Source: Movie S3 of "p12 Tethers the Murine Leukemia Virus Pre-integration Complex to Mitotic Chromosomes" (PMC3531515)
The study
The authors fluorescently label the MLV pre-integration complex (PIC), which carries the viral DNA to be integrated into the host genome, and follow it in live cells to ask how it travels and what the viral protein p12 does in it.

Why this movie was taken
It follows PICs in unarrested cells as they enter mitosis. Cells are human osteosarcoma U2OS carrying the mouse MLV receptor, infected with virions containing wild-type Gag plus Gag with GFP fused to p12. Green puncta are GFP-p12-labelled PICs. Red differs by part: in A, RFP-histone H2A (chromosomes); in B, RFP-lamin A (nuclear envelope). The parts play one after the other, with title cards; arrowheads and triangles are the authors' marks. Spinning disk confocal, 100x lens; 0.2 frames per second (one per 5 s); about 5 h after infection by the caption (the text implies about 7 h). Printed clock is minutes:seconds; it probably restarts for each part. Scale bar 10 µm.

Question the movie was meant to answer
Where are the PICs, and how do they move, relative to the chromosomes and nuclear envelope as a cell enters mitosis?

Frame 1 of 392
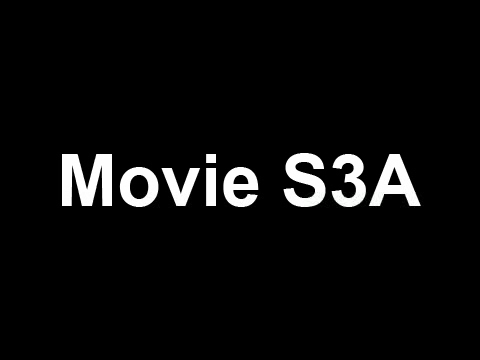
Murine leukemia virus must get its reverse-transcribed DNA onto host chromosomes, but its pre-integration complex (PIC) is too large to pass through nuclear pores. From other work, MLV infects productively only cells that divide, so the PIC is thought to wait in the cytoplasm until mitosis dismantles the nuclear envelope. Later imaging of the same GFP-p12 virus found that particles running along microtubules were still inside endosomes, while many without viral membrane, probably released cores, made only short, undirected moves [PMC4650138]. The Gag cleavage product p12 stays with the PIC and is needed after reverse transcription. One proposal is that it tethers the PIC to mitotic chromosomes, so that viral DNA is enclosed when daughter nuclei re-form.

Here U2OS cells carrying the mouse receptor have taken up virions in which some Gag bears GFP-p12, so each punctum should report a PIC, although a particle trapped in an endosome or not yet uncoated could look the same. In part A, RFP-H2A marks chromatin, showing condensation and alignment but revealing the envelope only indirectly; lamin A in part B will show that barrier itself. The test is whether PICs stay outside the nucleus before breakdown, then reach chromosomes and begin to move with them.

This opening frame is only the part A title card, so neither the cell's mitotic stage nor the PICs' positions can be judged yet.

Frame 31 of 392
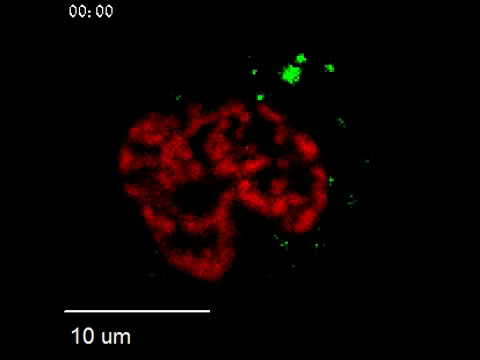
The cell is probably in prophase, with its PICs still excluded from the nucleus. RFP-H2A shows chromatin gathered into thick strands, many lining the nuclear periphery, with clear spaces between them; the large rounded gap may be a remaining nucleolus. The chromosomes still fill a smooth-edged, deeply indented territory, which suggests that the envelope is holding them in, although H2A cannot prove it is intact. The cleft could be an existing lobe of the nucleus, or centrosomal microtubules and dynein pushing and pulling on the envelope, as happens in other prophase cells.

Nearly all GFP-p12 puncta lie outside the chromatin, a few right at its edge, as expected if the envelope blocks PICs. The brightest body, over 1 µm across, is too large for a single PIC and is probably a cluster, either gathered near a microtubule-organizing centre or trapped in endosomes. This is the clock's zero, so movement cannot yet be judged.

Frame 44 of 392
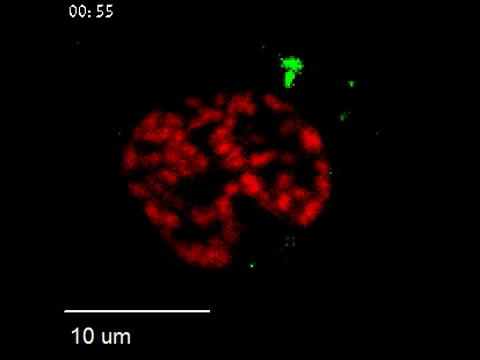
The cell is still in prophase. Its chromosomes go on condensing while the PICs move only outside them. RFP-H2A chromatin has resolved into shorter, more separate blocks. The territory has rounded slightly, mainly as its lower lobe drew in, but it keeps its smooth border and cleft. No GFP-p12 punctum has settled among the chromosomes, so the envelope is probably still a barrier.

The PICs differ in mobility. The large cluster stays just outside the nucleus, and from 00:35 to 00:55 a second body rests against its side facing the nucleus; a faint particle lay about 1.8 µm away on that side at 00:30, so it may have moved in. Another particle works along the opposite nuclear edge for about 2 µm over 20 s, with one brief step back, and is lost at 00:35; a bright punctum about 2.3 µm farther along the same edge at 00:45 may be its continuation. Such runs suggest microtubule motors, and gathering at the cluster would fit dynein carrying PICs to a centrosome. Neither microtubules nor endosomes are labelled, however, so vesicles could be carrying the particles, and fast puncta may be mismatched between frames.

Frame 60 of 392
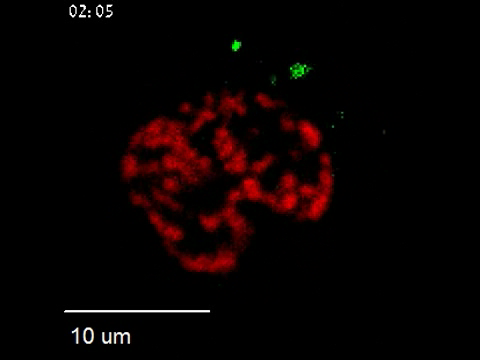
The cell remains in prophase, and the PICs go on moving without gaining access to its chromosomes. RFP-H2A chromatin has become slightly more distinct, with wider gaps between short blocks, but the peripheral blocks hold their places and the indented outline persists. No GFP-p12 punctum settles inside it, so the envelope is probably still confining chromosomes and excluding PICs.

The large cluster behaves like a station that particles visit. Its second lobe is gone by 01:00, is back at 01:15, and again seems two-lobed at 02:00, so such contacts are temporary, not lasting mergers. At 01:10 a bright punctum sits at the nuclear edge about 3.5 µm away; it moves about 1 µm toward the cluster in 5 s and is no longer seen at 01:20. By 02:05 another bright punctum lies about 4.5 µm from the cluster, its origin unresolved. Movement both ways would fit opposing dynein and kinesin pulls, on PICs or on endosomes carrying them. The cluster's dimming may reflect departing particles, bleaching or a focus shift.

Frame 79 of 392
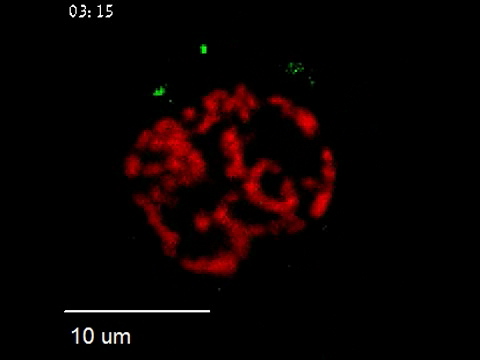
The cell is still in prophase, but its nucleus is changing shape more noticeably while PICs remain outside. By 03:10 RFP-H2A chromatin appears across the mouth of the cleft, and by 03:15 it bridges the two lobes, while nearby chromatin resolves into a smooth, curved strand. The envelope may be relaxing as the lamina weakens or forces on it change, though a slightly different focal plane could also bring this chromatin into view. Chromosomes still line a rounded boundary instead of spilling outward, so breakdown is not evident.

GFP-p12 particles now appear around more of the nucleus. One at the lower edge shifts about 1.5 µm between 02:55 and 03:10, then is gone by 03:15, probably out of plane. Two lie beyond the upper edge at 03:15, but their paths cannot be matched securely. From 02:15 to 02:25 a punctum crosses about 1.6 µm of the nuclear interior, reaching the end of a chromatin strand, and is gone by 02:30. With no sign of a breach it was probably running over or under the nucleus, and its quick passage shows that overlap alone is not attachment. The original cluster has lost about three quarters of its signal since 02:05; other particles stay bright, so dispersal or slow defocus is likelier than bleaching alone.

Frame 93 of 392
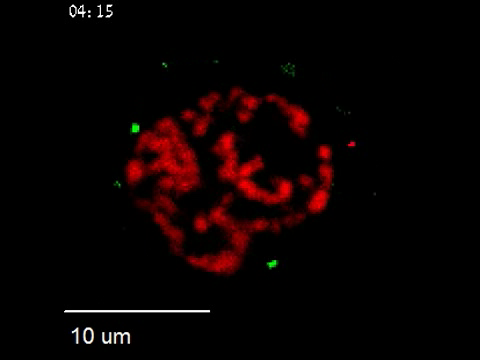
The cell is still in prophase, with chromosomes remodelling inside a territory that barely changes outline. The clearest event is in the nuclear interior: the curved RFP-H2A strand almost closes into a ring around a clear space at 03:25, then opens and shortens into a hook by 04:15, meeting the neighbouring block. Condensation is probably pulling in the arms, perhaps as chromatin comes off a disassembling nucleolus, although tilting through the focal plane could contribute.

GFP-p12 particles still gather around the nucleus. At 04:15 one bright punctum lies against the chromatin's outer edge and another about 2 µm beyond the lower lobe, but large jumps between frames prevent secure tracking. A faint speck in a chromatin gap, clearest at 03:45 and again weakly visible at 04:00 and 04:10, lies close to where a punctum stopped at 02:25. It could be a particle above or below the nucleus, or noise, so it does not establish entry. The original cluster stays in place and goes on fading, with only brief recoveries. That steady loss fits slow defocus or dispersal, and the flickers on top of it suggest that focus plays some part.

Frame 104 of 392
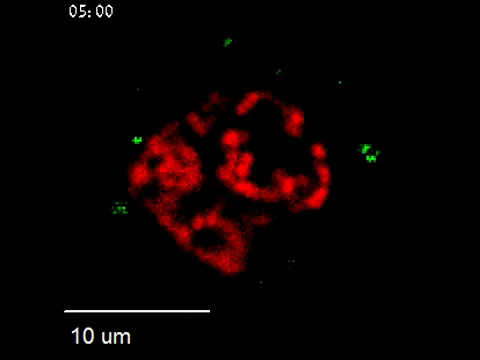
The cell still looks to be in prophase. Its chromosomes are contracting further inside the nucleus, and PICs touch that territory without staying. The RFP-H2A strand that linked the lower lobe to the far side thins from about 04:30, and only a faint piece remains by 05:00. Meanwhile the lobe's chromatin closes in around its clear space. Condensation may be pulling this strand inward, although it could also have tilted out of focus. The gap left along the boundary could be an early sign of the envelope loosening, but the other peripheral blocks hold their places and no GFP-p12 punctum enters.

On the opposite side, one particle seems to move about 2 µm toward the nucleus between 04:40 and 04:45, then about 2 µm back by 04:50, if it is the same one; such reversals would fit competing dynein and kinesin. Another meets the chromatin's outer edge at 04:50, but none is there at 05:00, so that contact was not stable tethering. The large cluster, which had stayed beside the nucleus since the start, is almost gone by 05:00, so any gathering point there has emptied or left the focal plane.

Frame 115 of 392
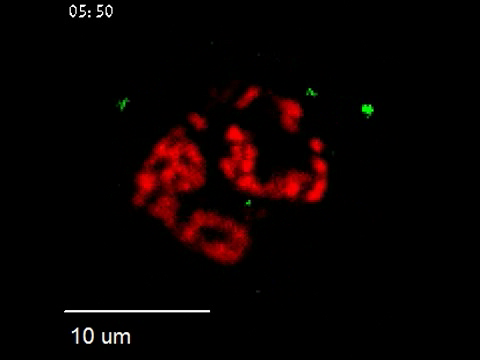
The cell is probably in late prophase, with the chromosomes contracting and the nuclear outline beginning to loosen. The lower lobe's RFP-H2A chromatin draws into a more compact ring, its tip retracting by about 0.7 µm. The once straight margin beside it becomes notched as blocks separate. These changes are gradual, so they fit condensation and perhaps weakening lamina, but the chromosomes do not spill outward.

By 05:50 a GFP-p12 punctum lies in the cleft between the lower lobe and the main chromatin, under 1 µm from the chromosomes, where the linking strand has nearly faded. It may be a PIC entering through an early breach, but the cleft could still be cytoplasm, and one time point cannot separate these or exclude a particle above or below the nucleus. A fainter contact with an upper chromatin block at 05:25 is gone by 05:30, so there is still no stable tethering.

Outside, a bright particle or cluster, if it is the same one throughout, comes within about 2 µm of the chromosomes, then retreats by a similar distance, as opposing motors might produce.

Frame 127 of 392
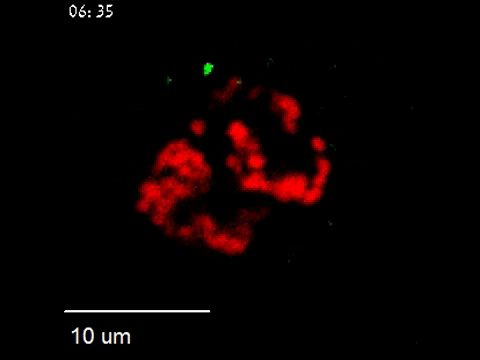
The cell is in late prophase, and the lower lobe is remodelling fastest, although the chromosomes have not yet dispersed. Its RFP-H2A ring is still closed at 05:55, breaks along its inner side by 06:05–06:10, and becomes an irregular band by 06:35, while the lobe's outer edge pulls in by about 0.5 µm. Elsewhere a chromatin block separates from the central strand, consistent with continuing condensation. Loss of nucleolar or envelope support could help open the ring, but rotation out of focus could too; the cleft strand I described as fading is faintly visible again.

A GFP-p12 punctum comes and goes in the cleft: it is near its earlier position at 06:05, and one is about 1.6 µm away at 06:15 and at the same place at 06:25, within about 0.8 µm of chromatin but missing in between. That repeated presence suggests the cleft is still cytoplasm that particles can occupy, since no lasting entry follows. At 06:30 and 06:35 a faint speck overlaps the outer tip of an upper chromosome block, a possible contact but too brief so far to call tethering. Just outside, a bright particle, if the same one, travels about 2 µm in those 5 s, compatible with motor transport.

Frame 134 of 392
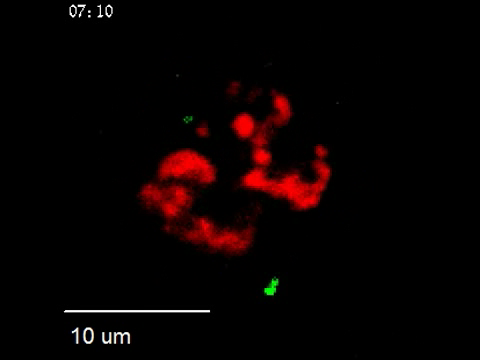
The cell remains in late prophase, its chromosomes compacting into discrete bodies as the territory starts to tighten. The RFP-H2A mass beside the cleft splits by about 06:55 into a smooth dome and a ragged lower group, while the central strand becomes a row of beads, its side block fading. By 07:10 the dome's outer edge and an upper peripheral block have shifted slightly inward, and the block now meets the strand. The envelope may be yielding to microtubule forces or releasing chromatin, although tilting could contribute, and the chromosomes show no sudden collapse or spread.

Most particles patrol the boundary. One, if the same throughout, shuttles between about 1.3 and 2.2 µm from the chromosomes; another skirts the lower lobe for nearly 4 µm in 25 s, as microtubule transport of a PIC or of an endosome could produce. In contrast, the faint GFP-p12 speck on the tip of the dim upper chromosome block stays within about 0.4 µm until 06:55, missing only at 06:40. That is 25 s since it appeared, the longest contact so far, but it is gone by 07:00 as the block dims, so release and loss of focus cannot be separated. At 07:05 a bright punctum almost touches the small isolated block and by 07:10 is dimmer and slightly farther away.

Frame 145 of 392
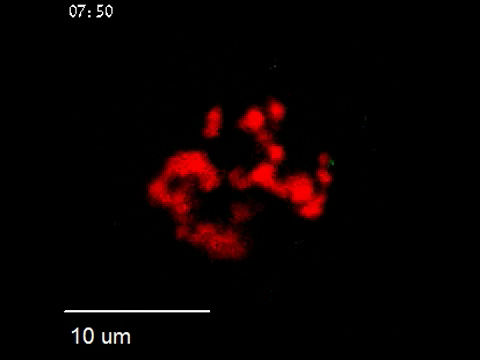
The cell is in late prophase, perhaps close to envelope breakdown, as condensed chromosomes shift inward from the nuclear boundary. By 07:50 the RFP-H2A chromatin on the outer left flank has drawn in by about 0.5 µm. The small isolated block almost disappears by 07:30 and returns as a bright, distinct rod nearly 1 µm to one side, no nearer the centre, so a tilting chromosome probably came into focus there. Chromatin also builds up gradually from 07:25 in the clear space between the central strand and the lower lobe. Chromosomes coming free of a weakening lamina could explain this, but so could chromosomes rolling into focus. The dome and ragged group I described as split are joined again in an arch, so that separation was probably partly a focus effect.

GFP-p12 particles still probe the periphery. One beside the isolated block lingers through 07:30, keeping 0.5 to 1.2 µm from it and never overlapping it, then moves off by 07:35. Such hovering differs from attachment, and an envelope between particle and chromosome would explain it. Another slides about 1.3 µm along the lower lobe in 5 s, then is gone by 07:35. At 07:50 a faint punctum touches an outer chromosome bead opposite the lobe, too briefly to show tethering or entry.

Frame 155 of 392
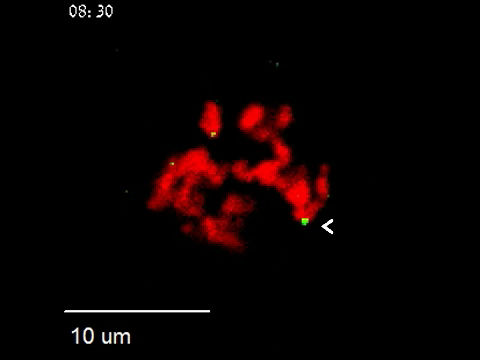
A PIC now appears to dock on a chromosome, holding longer than any earlier contact in this cell. At 07:55 a GFP-p12 punctum lies in the cytoplasm; by 08:00 one sits at the tip of the nearby chromatin block, about 2.6 µm away. If it is the same particle, it moved at about 0.5 µm/s, a plausible speed for microtubule transport. The punctum the authors mark then stays through 08:30, shifting only about 0.7 µm, while the RFP-H2A tip moves about 0.4 µm in the same direction. Moving together suggests tethering, as the p12 model predicts, though a PIC stuck to the envelope's outer face could behave likewise.

A second punctum sits at the inward-facing end of the isolated rod at every time point from 08:20 to 08:30, within about 0.4 µm, where an intact envelope should exclude it. A fainter one appears at 08:30 on the outer edge of the chromatin arch. With chromosomes becoming more irregular and their margins uneven, and the territory smaller than before, the envelope is probably breaching, although RFP-H2A cannot show this and particles could lie above or below.

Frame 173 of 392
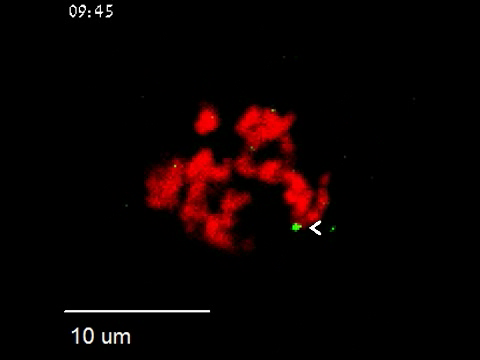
PICs are now holding onto several chromosomes, which suggests that the envelope has been breached and the cell is entering prometaphase. The GFP-p12 particle docked at 08:00 is still at its chromosome's tip at 09:45, having moved about 0.75 µm since 08:30 and kept close to the moving tip. That continued co-movement strengthens the case for tethering, although an envelope remnant could also hold the two together. At 08:40 a second, brighter particle, also marked by the authors, appears on the isolated rod, about 1 µm from the punctum already at its end. A particle lay about 4 µm away outside at 08:35 and may be the one that landed. The pair holds through 09:00, then both fade together by 09:05–09:10, leaving only a faint speck. The rod stays bright, so a joint release or a small tilt is possible.

Smaller puncta keep to other chromosomes: one at a chromatin end facing the clear space from 08:45 to 09:30, where an intact envelope should have kept it out unless it lies above or below; one on the upper mass from 09:20; and the one on the arch's outer edge, seen in nearly every frame. Meanwhile two upper RFP-H2A blocks join into one mass and the lower lobe splits, so chromosomes are rearranging but not yet aligning.

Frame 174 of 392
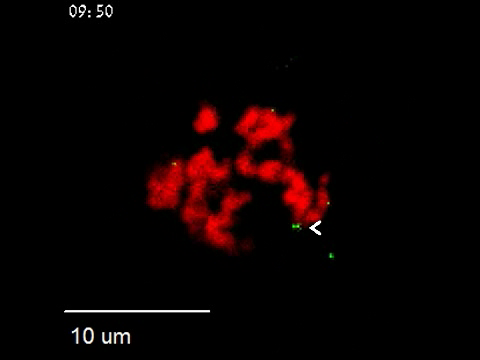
The PICs now behave as two populations: some are held on chromosomes while at least one still moves freely outside. Over these 5 s the RFP-H2A chromosomes barely change, as expected for prometaphase chromosomes not yet being drawn into a plate. The marked GFP-p12 particle stays at its chromosome's tip, and fainter puncta keep their places on the upper mass and on the outer chromatin opposite, shifting by less than about 0.2 µm. A nearby punctum in the cytoplasm, if it is the same one, travels nearly 2 µm, or about 0.4 µm/s. That is compatible with microtubule transport, so the still particles are probably anchored rather than simply in a quiet cytoplasm.

The docked particle now looks dimmer and two-lobed, which could mean two PICs side by side, but noise in a weak signal could do the same. Specks on the small isolated block and in the chromatin bridge below the upper mass are lost, so those contacts remain unproven.

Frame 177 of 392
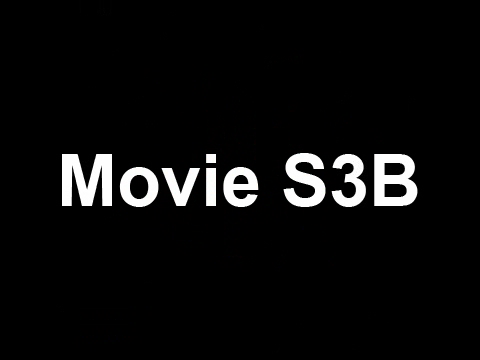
Part A ends with PICs on chromosomes that have not yet aligned, so this cell cannot show whether they stay attached through metaphase and segregation. The sequence was long exclusion with motor-like movement outside the nucleus, then from about 08:00 a GFP-p12 particle that held its place on a chromosome tip. Envelope breach was only inferred from chromosome shape and from puncta among the chromosomes.

This frame is the part B title card and shows no cell. The next sequence follows RFP-lamin A, which reports the barrier more directly. From other work, CDK1 phosphorylation disassembles the lamina and lamin A disperses into the cytoplasm, though membranes and pores can become leaky before the lamin rim is gone. If the envelope is what excludes PICs, they should stay outside a continuous rim and enter only once it gaps or disperses. Chromosomes will be unlabelled, so tethering will be harder to judge there.

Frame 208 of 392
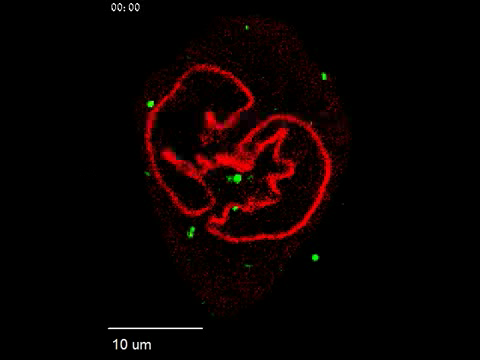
A different cell, probably in prophase, now shows the barrier directly: RFP-lamin A forms a smooth outer rim and deep, crumpled folds, and the PICs appear to be on its cytoplasmic side. The brightest GFP-p12 body, nearly 1 µm across, looks as if it is inside the nucleus, but it sits in a pocket between folds that appears to open to the cytoplasm through a narrow gap between two lobes. The pocket has the same faint lamin haze as the cytoplasm, while the nuclear interior is darker, which supports this reading. Such a pocket could form where dynein and centrosomal microtubules pull on the envelope, and would also gather PICs carried toward the centrosome, though neither is labelled.

Other puncta touch the outer rim or one fold; one near or beyond the cell margin may not have been taken up. Apparent breaks in the inner folds lie where the image is blocky, so they do not show breakdown. The faint cytoplasmic lamin could be early disassembly or simply excess RFP-lamin A.

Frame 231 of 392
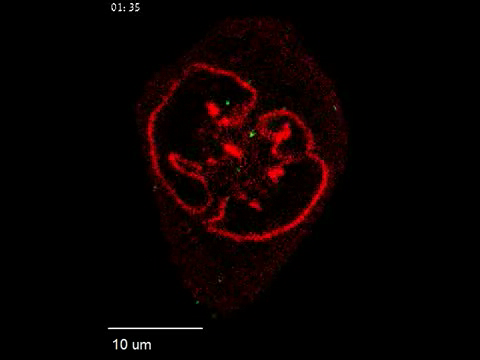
The cell is now losing its lamina, beginning with the deep folds around the central pocket while the outer rim still holds. RFP-lamin A shows the lower fold shortening into a hook by 00:50, then fragmenting by 01:35, as neighbouring folds condense into clumps. Another fold meets the outer rim at 01:05, where a notch develops. Mitotic phosphorylation probably weakens the lamin network while microtubule forces tear it and tension pulls the pieces back, although folds leaving the focal plane could look similar. Gaps among the inner folds persist in clear images, so I was wrong to attribute them to blockiness.

The GFP-p12 cluster stays in place in the pocket but dims from 01:10 to a trace at 01:35. A bright punctum is already in the mouth of the cleft between the lobes at 01:15, about 5.5 µm away while the cluster still shines, so it more likely came in from the cytoplasm than off the cluster. Another punctum lies inside the upper lobe's rim, beside its broken fold, at 01:25, 01:30 and 01:35, brightening in one place. That is better evidence of entry through the opening folds than a single sighting would be, although it could lie above or below the nucleus. The lobe interiors remain darker than the cytoplasm.

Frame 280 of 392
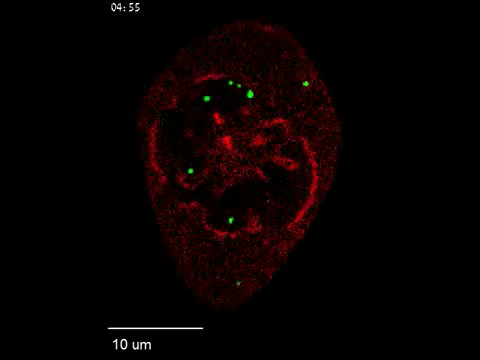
The cell is breaking down its nuclear envelope, and PICs are settling inside the opened nuclear territory. RFP-lamin A first gives way where the upper lobe faces the cleft: its inner wall parts from the rim at 02:00 and disperses by 02:15. The upper rim itself then shows two clear gaps by 02:25, at the sites the authors mark. By 04:55 only arcs remain, with the right flank lasting longest, while lamin haze rises in the cytoplasm as expected when mitotic phosphorylation frees lamin subunits.

GFP-p12 puncta are just inside the upper rim at 02:00 and 02:05, about 20 s before the gaps there are clear. They may have come through the cleft wall or through openings too small to see, and none is caught crossing. Once inside they stay: one near the upper breach holds within about 0.4 µm from 02:25 through 04:55, another near the lower rim, beside a new gap, shifts about 0.9 µm after 02:55, and a third beside the broken left fold moves about 1.2 µm. Particles in the cytoplasm change position more. In other cells too, cores enter and dock as soon as breakdown starts [PMC4650138]. This retention suggests tethering to unlabelled chromosomes, although lamina remnants could also hold them.

The lobes stay dark despite wide gaps, probably because condensed chromosomes exclude lamin, so darkness does not prove an intact barrier as I had implied.

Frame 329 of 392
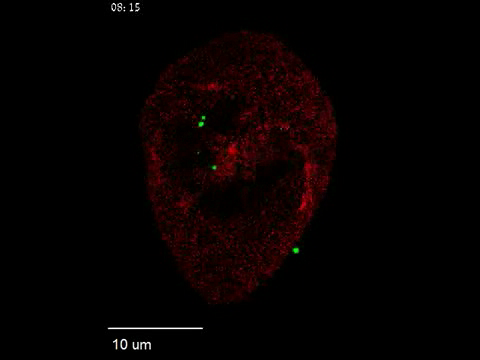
The cell has probably reached prometaphase: its lamina is nearly gone, and several PICs move slowly inward within the former nuclear territory, as if carried by chromosomes. RFP-lamin A arcs thin steadily, leaving by 08:15 a right-flank remnant, a scrap above and a central clump. The dark zones, probably chromosomes, draw inward around a central lamin haze, perhaps where the spindle is forming.

One upper GFP-p12 punctum, if the same throughout, drifts inward about 2.5 µm between 04:55 and 06:40, roughly 1.4 µm per minute, then shifts less, ending with a small neighbour beside it. This is far slower than the motor-like runs in part A, and it leaves the nearby lamin arc behind, so I now favour chromosome tethering over the lamina remnants I suggested. Another drifts about 1 µm before being lost after 07:50.

Retention is not universal: the lower-rim particle is gone by 06:15, through release or defocus. A bright punctum nearly stationary at the cell margin from about 06:10, possibly an outside virion, shows that stillness alone does not prove tethering.

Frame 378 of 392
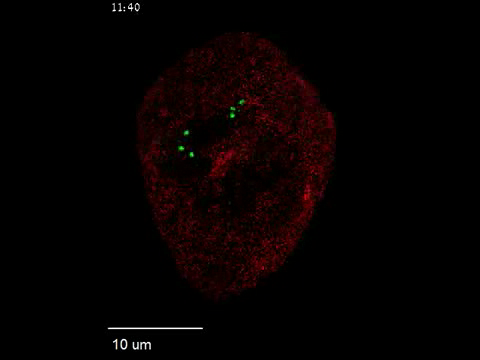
The cell is still in prometaphase, and several PICs now keep close to what are probably its chromosomes as the last lamina disappears. The upper RFP-lamin A scrap is lost by 09:50 and the right-flank arc shrinks to a stub. Because nearby GFP-p12 puncta remain, lamina remnants are an even poorer explanation for their retention. Two left puncta, if the same throughout, drift about 2 and 3 µm between 08:50 and 11:40. The upper punctum is back in view at 08:35 within about 0.3 µm of where one was lost at 07:50, so that loss was probably defocus; it then moves about 1 µm, always beside the dark zone. Such slow drift, about 1 µm per minute or less, fits carriage by chromosomes, not the fast runs in part A.

By 11:40 six puncta form two groups of three bordering the same dark zone, perhaps after gathering there, though some may have come into focus. The central lamin haze narrows into a bar between dark zones, possibly as chromosomes crowd around the spindle. Not every contact lasts in view: the PIC beside the haze is lost by 11:10, through release or defocus. No metaphase plate is evident.

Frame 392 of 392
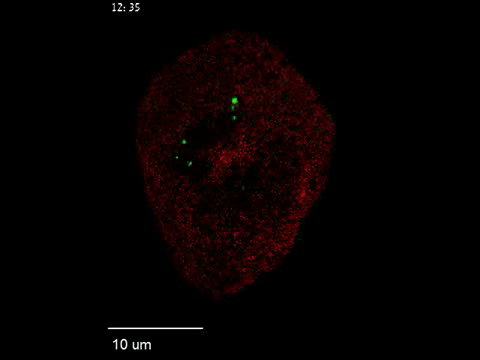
The cell ends the movie still in prometaphase, with its PICs held in groups beside what are probably its chromosomes. The clearest evidence yet is that three GFP-p12 puncta on the left each shift about 1 µm in the same direction over 55 s, nearly keeping their spacing while the cell outline stays put. They are probably riding one chromosome or neighbouring ones pulled by the spindle, since independently transported particles should separate. The upper group instead lines up, its outer member swinging about 0.7 µm while the inner one barely moves, as if on a pivoting chromosome arm.

One left punctum is lost at 12:25 but faintly visible at 12:35, so dimming need not mean release. The last RFP-lamin A stub blurs further; the central haze is still a bar lying between dark zones, so that arrangement lasts to the end, as it might if chromosomes ring a forming spindle.

Across both parts, PICs stay mostly outside the nucleus, gain access as the envelope breaks down, then are retained near chromosomes. This supports tethering but does not show p12 is the tether, nor that PICs persist through segregation.

